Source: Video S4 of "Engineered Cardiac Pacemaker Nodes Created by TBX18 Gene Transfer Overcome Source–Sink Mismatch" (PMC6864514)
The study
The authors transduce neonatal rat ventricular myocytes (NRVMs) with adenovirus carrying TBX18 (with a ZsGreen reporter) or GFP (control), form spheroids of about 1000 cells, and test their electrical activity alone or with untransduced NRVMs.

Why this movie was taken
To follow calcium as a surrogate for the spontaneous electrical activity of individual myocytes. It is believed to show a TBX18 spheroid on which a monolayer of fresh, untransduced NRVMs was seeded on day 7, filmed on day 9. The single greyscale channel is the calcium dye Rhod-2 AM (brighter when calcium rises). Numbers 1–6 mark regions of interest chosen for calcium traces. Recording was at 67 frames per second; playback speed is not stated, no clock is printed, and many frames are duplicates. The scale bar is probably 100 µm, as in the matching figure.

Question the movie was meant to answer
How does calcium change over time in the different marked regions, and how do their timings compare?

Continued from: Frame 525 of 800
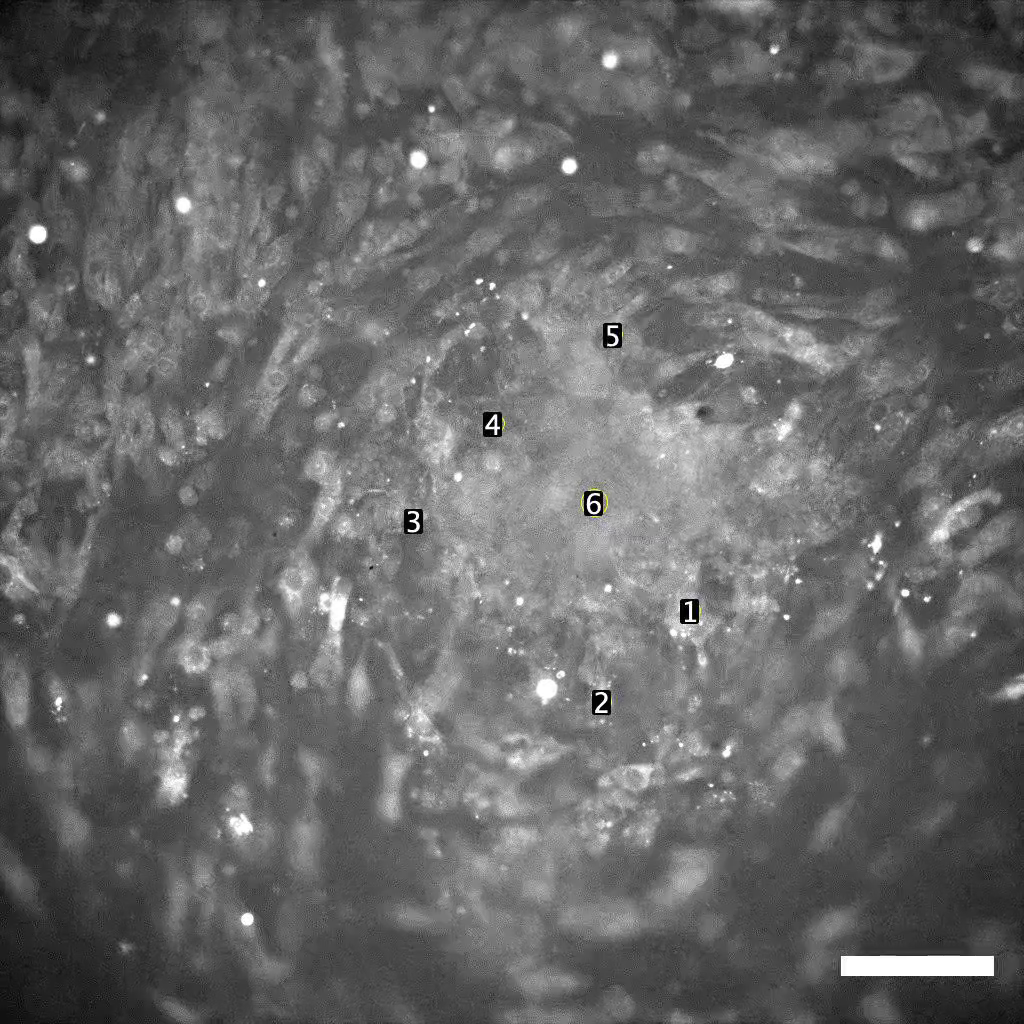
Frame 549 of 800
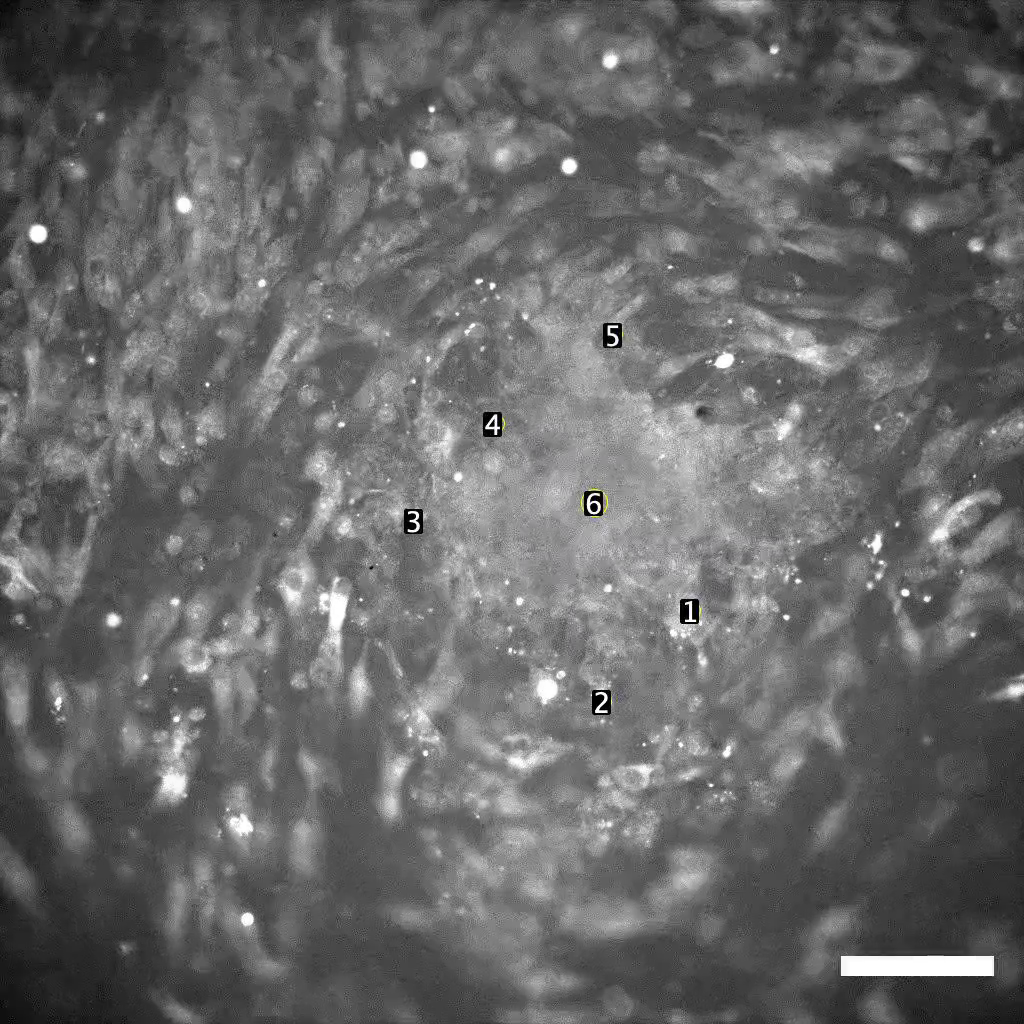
The coupled sheet fires its fifth beat, ending its longest pause, and the leading side has changed. The slow rise near region 1 turns into a fast upstroke between frames 525 and 527. At frame 527 regions 1, 2, 4, 5 and 6 are at 94% of peak or more, while region 3 and the outer sheet are near 77%. The second and fourth beats ran the other way, from the sheet beyond regions 3 and 4 toward region 1.

The gaps are now about 135, 104, 94 and 180 file frames. A slower site near region 1 probably fired this beat after the faster one beyond regions 3 and 4 fell silent. In the sinoatrial node, shifts of the leading site go with changes in rate [PMC8069964], and neonatal myocyte sheets can also change activation site [PMC4452796]. The spheroid's margin could be the new source, but the ramp also involved sheet cells around it.

The rise is only about 64% of the first beat's, despite the longest rest. A store that refills with rest would predict the opposite, so weaker release or loss of responsive dye is more likely. The spheroid again recovers earlier than the outer sheet, and calcium is still falling at frame 549.

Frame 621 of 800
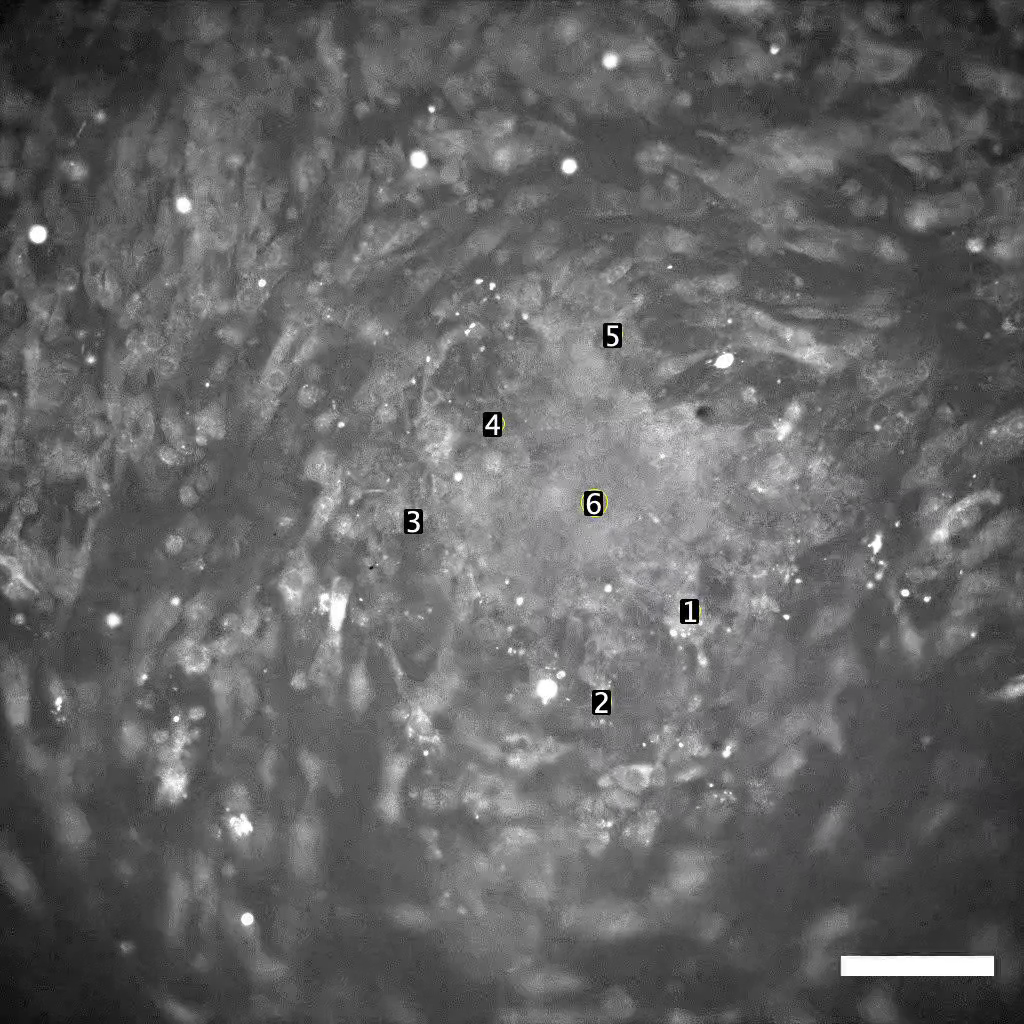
The myocytes clear the fifth beat's calcium and settle back into diastole, with no sixth beat through frame 621. Rhod-2 falls in the cells below region 3 and outside region 2 until roughly frame 573–585, then changes little, so recovery takes about 50–60 file frames from the foot of the transient, including a slow tail. That is broadly similar to earlier beats, and the longest pause left no prolonged load for SERCA and sodium–calcium exchange. In adult rat ventricle rest can enlarge the next release; here the beat after the long rest was smaller than all before it, so no such effect shows.

No after-release follows, and no marked region rises alone. The sheet is about 95 file frames past its upstroke, roughly the shortest earlier gap, without a beat or a new ramp near region 1. If the faster site beyond regions 3 and 4 had recovered, it could have fired by now. Continued silence would suit a slower site in control, though it cannot exclude an impulse that fails to spread.

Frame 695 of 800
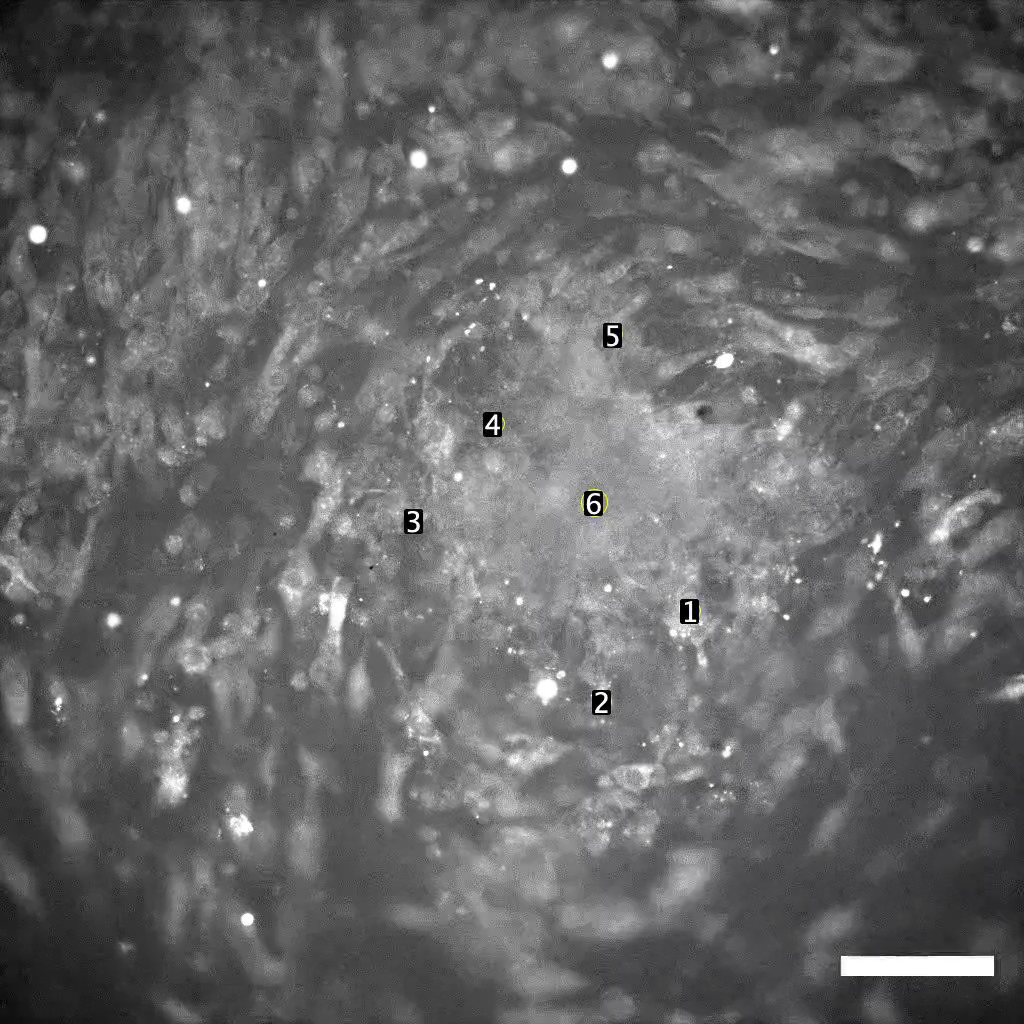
The coupled sheet stays quiet after its fifth beat, and then the spheroid and its region 1 margin begin the sixth. Rhod-2 is flat until about frame 670, when a slow rise starts near region 1, as it did before the fifth beat. It reaches about 16% of the coming peak there at frame 691 and 24% at frame 693. At frame 695 the upstroke is under way: region 1 is at 50%, region 2 at 42%, the core (region 6), 4 and 5 at 36–38%, region 3 at 27%, the sheet beyond region 1 at 31%, and the sheet beyond regions 3 and 4 at only 9%. Sharper cell outlines from about frame 643 are video encoding, not calcium.

Excitation therefore moves outward from the spheroid and its region 1 side, and reaches the side that led the second and fourth beats last. The trigger's shift has held for two beats.

The gap is about 170 file frames, close to the previous 180. A slower site in steady control explains both long waits, perhaps after cooling or light stress silenced the faster one. Blocked impulses from a faster source are less likely, since no local calcium rise appears between the beats.

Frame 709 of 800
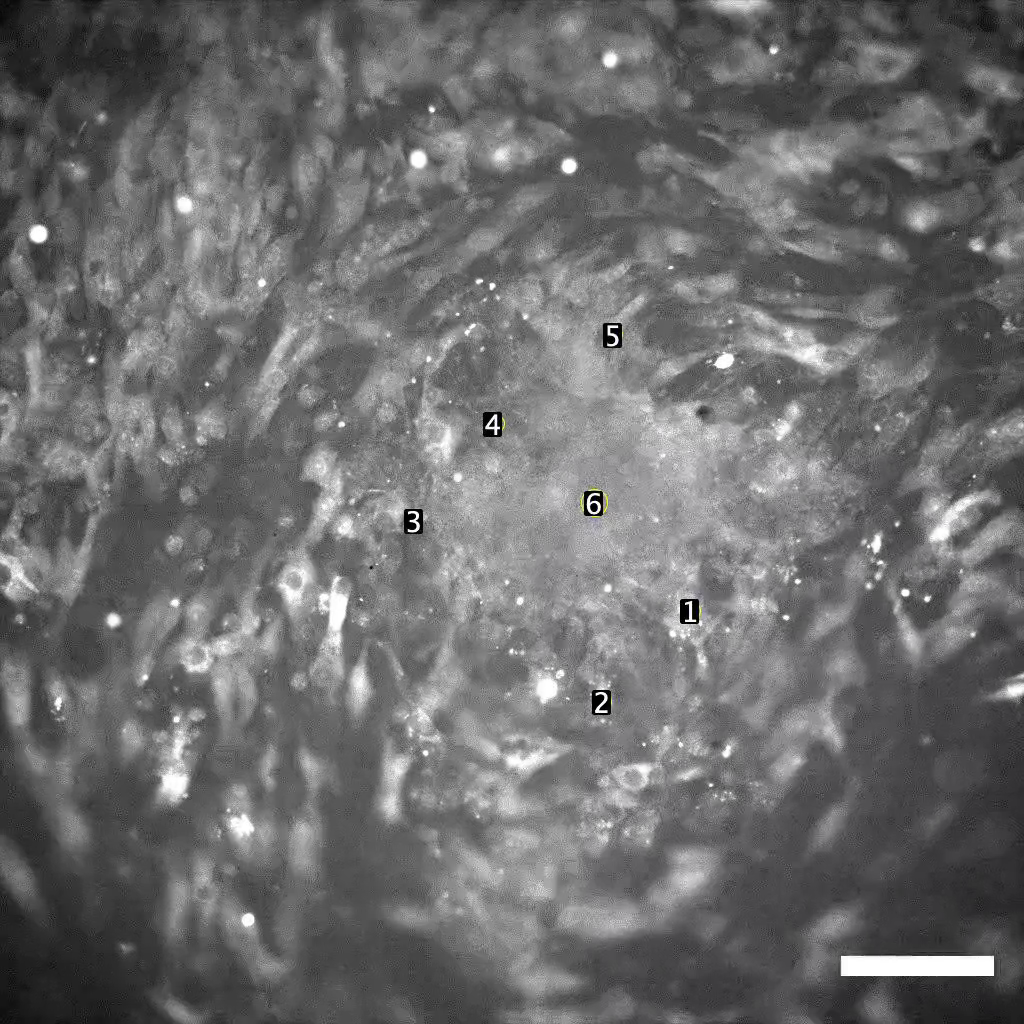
The coupled sheet completes its sixth upstroke. By frame 697 Rhod-2 is near peak at regions 1, 2, 4 and 6 (88–95%), at 84% in region 5 and 76% in region 3, but still at 69% in the sheet beyond regions 3 and 4, which peaks only about frame 705–707. By frame 709 the spheroid's regions have already fallen to about two-thirds of peak, while the outer sheet is just starting down.

The order confirms that the spheroid and the cells near region 1 fired first. This is the first pair of beats compatible with the spheroid pacing the sheet, although the earliest rise lies at its margin rather than at region 6, and haze hides which cells carry it. The first four beats showed no such lead, so the sheet does not depend on this site alone.

The gaps are now about 135, 104, 94, 180 and 170 file frames: shorter waits with the earlier trigger, longer ones with the new. The transient has shrunk again, to about 56% of the first beat's rise, evenly across the field, while resting contrast between cells has not fallen. Simple fading of all the dye fits that poorly; weaker release, or loss of the cytosolic dye that responds, fits better.

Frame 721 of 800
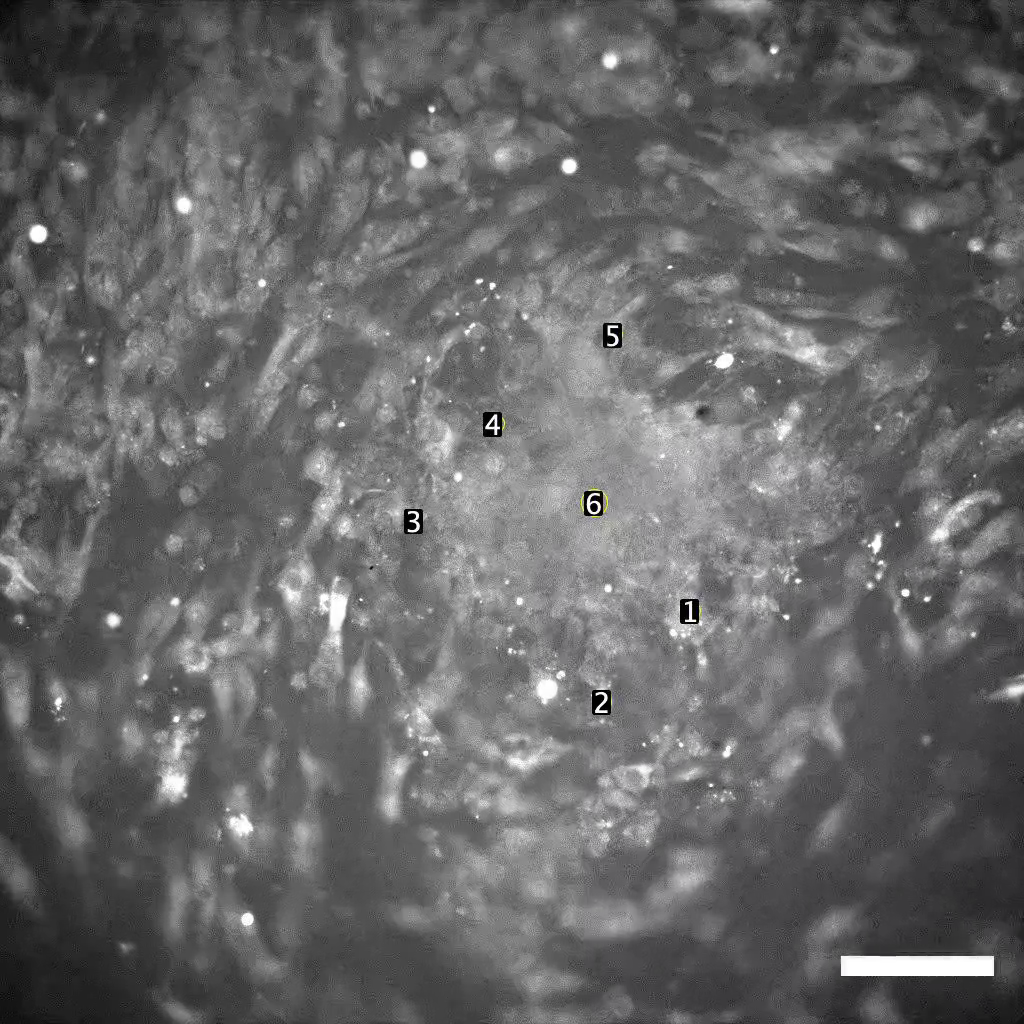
The myocytes are now well into clearing the calcium from the sixth beat. Rhod-2 falls steadily from frame 709 to 721 in the sheet all around the spheroid, with no plateau or second rise. Half-recovery of the whole field takes about 19 file frames, against 16 after the first beat, so clearance has slowed only slightly over the recording.

The spheroid again leads the recovery: regions 1, 2, 4 and 6 lose half of their rise about 14 file frames after the upstroke and most of it by frame 717, while region 5 and the outer sheet take 17–20. This holds whichever side fired first, so the briefer transient belongs to the spheroid's cells or their setting, not to the direction of spread.

Pale nuclear discs begin to stand out farther out in the sheet, which again fits nuclear calcium lagging behind the cytosol.

If the slower rhythm of about 170–180 file frames holds, the next beat would fall after the recording ends; a return to the gaps of about 94–104 would put one near frames 789–799.

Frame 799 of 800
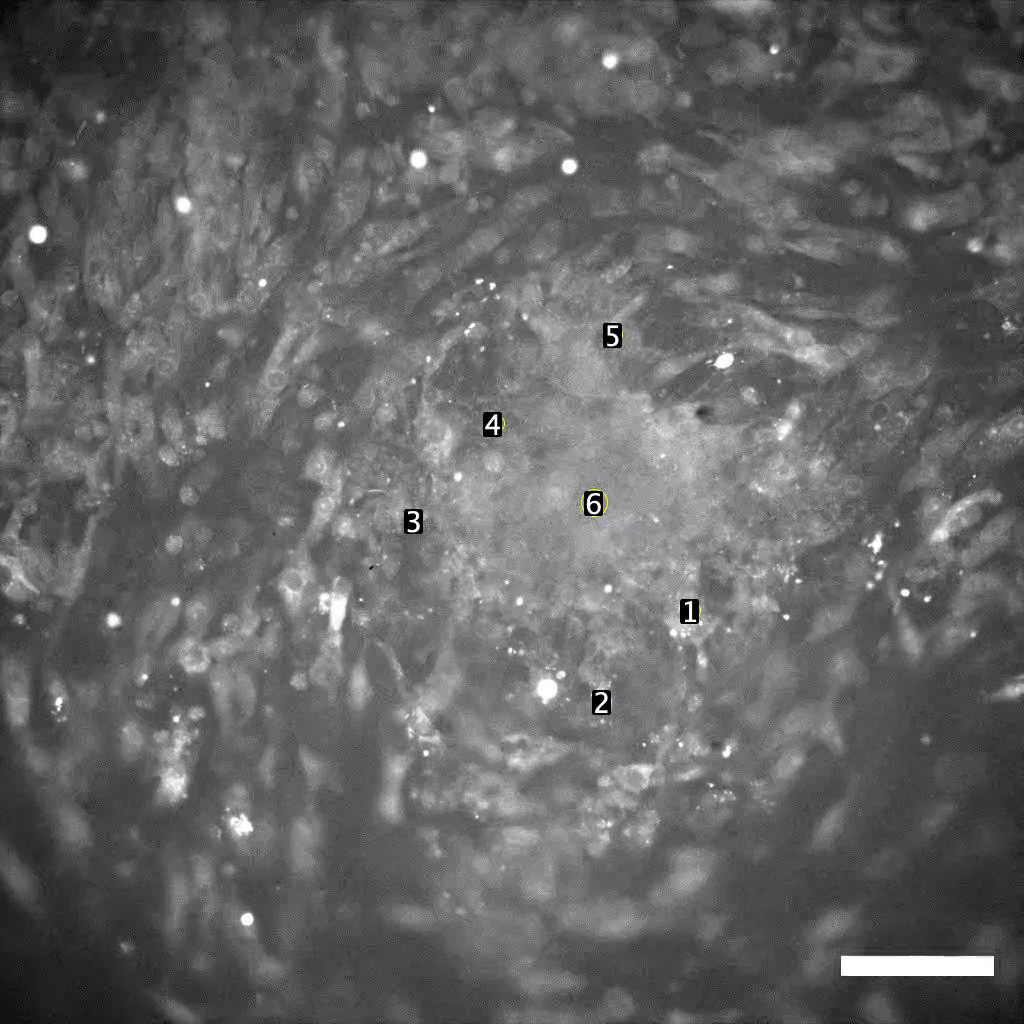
The myocytes finish clearing the sixth beat's calcium and rest in diastole, with no seventh beat through frame 799. Rhod-2 falls in the cells below region 3 and outside region 2 until roughly frame 747–760, then holds near its resting level. That recovery, about 50–65 file frames from the foot, resembles the one after the fifth beat, so SERCA and sodium–calcium exchange again empty the cytosol well before the next trigger. No after-release, isolated rise or new ramp near region 1 appears.

The sheet is now about 104 file frames past its upstroke, so a return to the shortest gap (94) looks unlikely, but the recording ends too soon to test whether the gap near 170 would repeat.

Across the movie, the sheet fires six widespread beats at uneven intervals, with brisk release and slower clearance, and each beat is smaller than the last. Near-shared timing supports electrical coupling. The second and fourth beats clearly spread from the side of regions 3 and 4, and the first and third show weaker signs of the same. The last two begin with a slow rise near region 1 and spread from the spheroid's side, so the leading site moved. Pacing from the spheroid's margin is plausible for those two, but the core at region 6 never clearly fires first.

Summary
Neonatal rat ventricular myocytes form a coupled sheet around a spheroid, probably TBX18-transduced. Each beat probably starts when a trigger site reaches threshold and gap junctions spread the action potential. L-type channels and ryanodine receptors then raise cytosolic calcium, and SERCA and sodium–calcium exchange clear it; these molecular steps are known from other work, not seen here.

Rhod-2 rose in six widespread beats, with half-rise near file frames 14, 148, 252, 346, 526 and 696. Recovery took about 35–40 frames to 90%, with a slow tail, ending in diastole (frames 345 and 799). The gaps were about 135, 104, 94, 180 and 170 frames, so the rhythm first shortened and then lengthened; images advance evenly, but playback cannot be converted to seconds with confidence. Calcium cleared well before every new beat, so trigger timing, rather than clearance, probably set the rhythm. The rise shrank with every beat, to about 56% of the first by the sixth, evenly across the field. No spontaneous after-release was seen.

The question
The movie answers this in large part. All six regions rise and fall in every beat. Region 6 rises by about 10% of its resting light in the first beat, regions 2 and 4 by 8–9%, regions 1, 3 and 5 by 13–15% and the outer sheet by about 20%. Regions 1, 2, 4 and 6 recover soonest, losing half of their rise in about 12–15 file frames, against 14–18 in regions 3 and 5 and 16–21 outside.

The order changes during the movie. In the second and fourth beats (frames 149 and 347), the sheet beyond regions 3 and 4 and region 4 itself are well ahead, and region 1, the core and the sheet beyond region 1 come last; the first and third beats give weaker signs of the same direction. Before the fifth and sixth beats a slow rise builds for about 20–25 frames, strongest near region 1 (frames 505–525 and 670–693), and the sheet beyond regions 3 and 4 fires last. No such ramp precedes the earlier beats. So the spheroid followed the sheet at first, and its margin or nearby cells may have led later. Lags are of one or two file frames, number labels cover part of each region, and the sample's identity is only probable.

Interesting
1. The pacemaker site probably shifted. The longer gaps arrive together with the ramp and the reversed direction of spread. A slower site near region 1 may take over when the faster one falls silent; in the sinoatrial node, rate changes also accompany shifts of the leading site [PMC8069964]. Confidence in the change of direction is fairly high, lower that TBX18 cells cause it. Voltage imaging with the ZsGreen reporter, compared with GFP spheroids, would test it.

2. The spheroid's transients are briefer than the sheet's, whichever side fires first. Its cells may have shorter action potentials or faster calcium removal, or the three-dimensional packing may matter. I am confident of the pattern and unsure of the cause; confocal or light-sheet imaging and a caffeine pulse to measure stores would help.

3. The transients weaken while resting contrast between cells does not fall. Release may decline, or cytosolic dye may be lost while dye in organelles stays. Repeating the recording in fresh fields and at lower light would separate these.

4. Nuclear calcium lags the cytosol in many sheet cells, whose nuclei stay bright as cytoplasm dims. This fits diffusion through nuclear pores [PMC6373492]. I am fairly sure of the pattern; a nucleus-targeted indicator would test the cause.

